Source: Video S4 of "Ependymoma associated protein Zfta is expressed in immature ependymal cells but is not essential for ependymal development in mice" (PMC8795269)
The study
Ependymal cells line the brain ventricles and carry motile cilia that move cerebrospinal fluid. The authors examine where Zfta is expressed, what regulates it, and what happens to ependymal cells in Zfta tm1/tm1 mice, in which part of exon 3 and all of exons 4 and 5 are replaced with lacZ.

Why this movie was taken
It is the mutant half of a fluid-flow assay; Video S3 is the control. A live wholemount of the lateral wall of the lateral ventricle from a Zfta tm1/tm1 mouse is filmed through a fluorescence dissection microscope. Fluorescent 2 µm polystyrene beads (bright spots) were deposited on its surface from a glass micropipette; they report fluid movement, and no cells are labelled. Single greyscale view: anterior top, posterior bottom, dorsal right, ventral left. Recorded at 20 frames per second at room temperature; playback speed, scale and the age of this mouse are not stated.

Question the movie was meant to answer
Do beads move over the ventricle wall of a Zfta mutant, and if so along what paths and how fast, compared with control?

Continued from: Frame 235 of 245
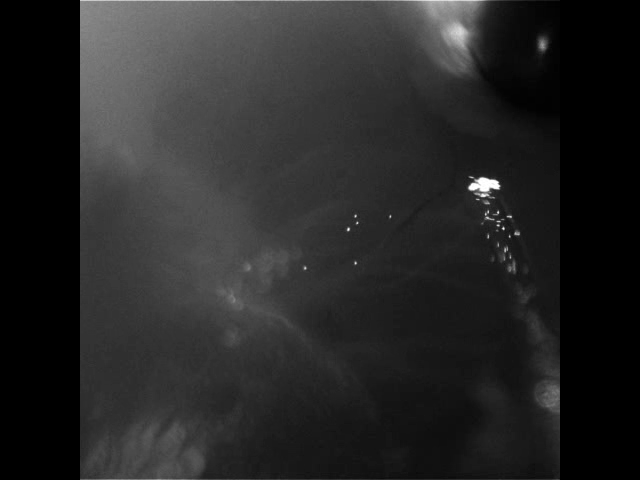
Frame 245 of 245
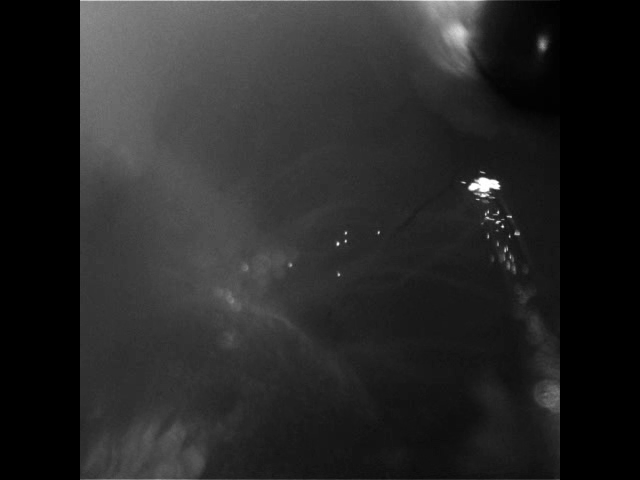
The mutant ependyma is still driving steady, directed flow as the movie ends. Over about 0.8 s, five of the six sharp beads advance at nearly the same pace and turn progressively: the trio and trailing bead head mainly posteriorly, the ventral-edge bead mainly ventrally. The lone bead, farthest along, runs almost straight ventrally and slightly anteriorly. It softens a little and drops to about three-quarters of the others' speed, the slowing I left open. It still greatly outpaces the nearby blurred beads, so it is probably entering a slower layer, though weaker local ciliary drive could contribute.

One bead clears the cluster at roughly half the stream's speed and another emerges at its anterior edge, after others reached the mouth through the shaft. The stream shows no surge, so slow outflow again seems to deliver beads that the current then entrains.

Zfta tm1/tm1 ependyma can therefore probably still beat in a coordinated way, although ciliary beating is not visible here. In the control movie beads follow the same kind of route, ventrally and then posteriorly and ventrally into a slow, blurred group, so nothing in this path marks the mutant as abnormal.

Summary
Ependymal cilia move cerebrospinal fluid when many of them beat in aligned directions. In this Zfta tm1/tm1 wall, the beads report a directed current throughout. The file skips recorded frames (bead steps mostly repeat as two, two, one), so 245 frames span about 20 s at 20 recorded frames per second. From 0 to 3.8 s, beads left the pipette region ventrally, curved posteriorly, then turned ventrally again. From 3.8 to 11 s, successive beads repeated this turn at steady speed while only one left the cluster, at about 7.5 s. Release resumed at about 11 s, and by 17–19 s six sharp beads moved at almost equal speeds. The pipette leaked slowly throughout: beads climbed its shaft, and later releases followed their arrival at the mouth. But free beads were slowest beside the mouth and nearly doubled their speed farther out. The fastest shaft beads slowed by about half over the movie while the stream did not weaken. Coordinated ciliary beating best explains this transport; outflow supplied the beads. One bead crept near the source at the start and was held at the bend at about 4.5–6 s; another stalled for about 0.35 s at about 15.5 s. Both recovered. Ventrally, beads blurred and slowed, finally creeping at about a fifth of the upstream speed. No cilia were seen here.

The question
Beads do move over the mutant wall, first ventrally, then posteriorly and ventrally around a bend, toward a slow ventral zone. Frames 1–48 show the curved stream; frames 98–150 show the same four beads following the turn; frames 212–245 show later beads still moving fast. Between frames 98 and 150, beads at the bend crossed about 4% of the field width per second, and the slow leading group about 0.5–1.3%. In the control movie, beads take a similar path and mid-stream beads cross about 3% of the field width per second, also ending in a slow, blurred group. The mutant therefore shows no sign of slower or misrouted flow, but with one wall of each genotype and no stated scale, a modest difference cannot be excluded. The paper's ciliary movies agree: mutant E1 cilia beat, at a frequency within about 10% of control.

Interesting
First, beads repeatedly blur and slow in the ventral zone, while sharp beads overtake blurred ones nearby; within that zone speed rises about threefold from the blurriest to the sharpest beads. This probably reflects height above the cilia or a wall curving away. Control beads do the same, so it is unlikely to be a mutant defect. I am fairly sure of the layer effect. Depth-resolved bead tracking, then ciliary imaging there, would test it.

Second, the current has a clear posterior component after the bend. In normal mice, flow bends ventrally at the anterior horn and then runs posteriorly and ventrally toward the foramen of Monro (PMC11870595), and the control beads here turn the same way. This is therefore probably normal local steering rather than altered planar polarity. Basal-foot orientation mapped at the bend in mutants and littermates would test it.

Third, late beads cut through more posteriorly than the most anterior early ones (frame 98 versus 245). Most late beads retrace paths that early beads had already taken on the posterior side, so the flow pattern looks stable and where each bead left the cluster probably sets its route. My confidence is moderate. Repeated releases from a fixed tip, and controls with ciliary beating stopped, would test this and measure the part played by outflow.

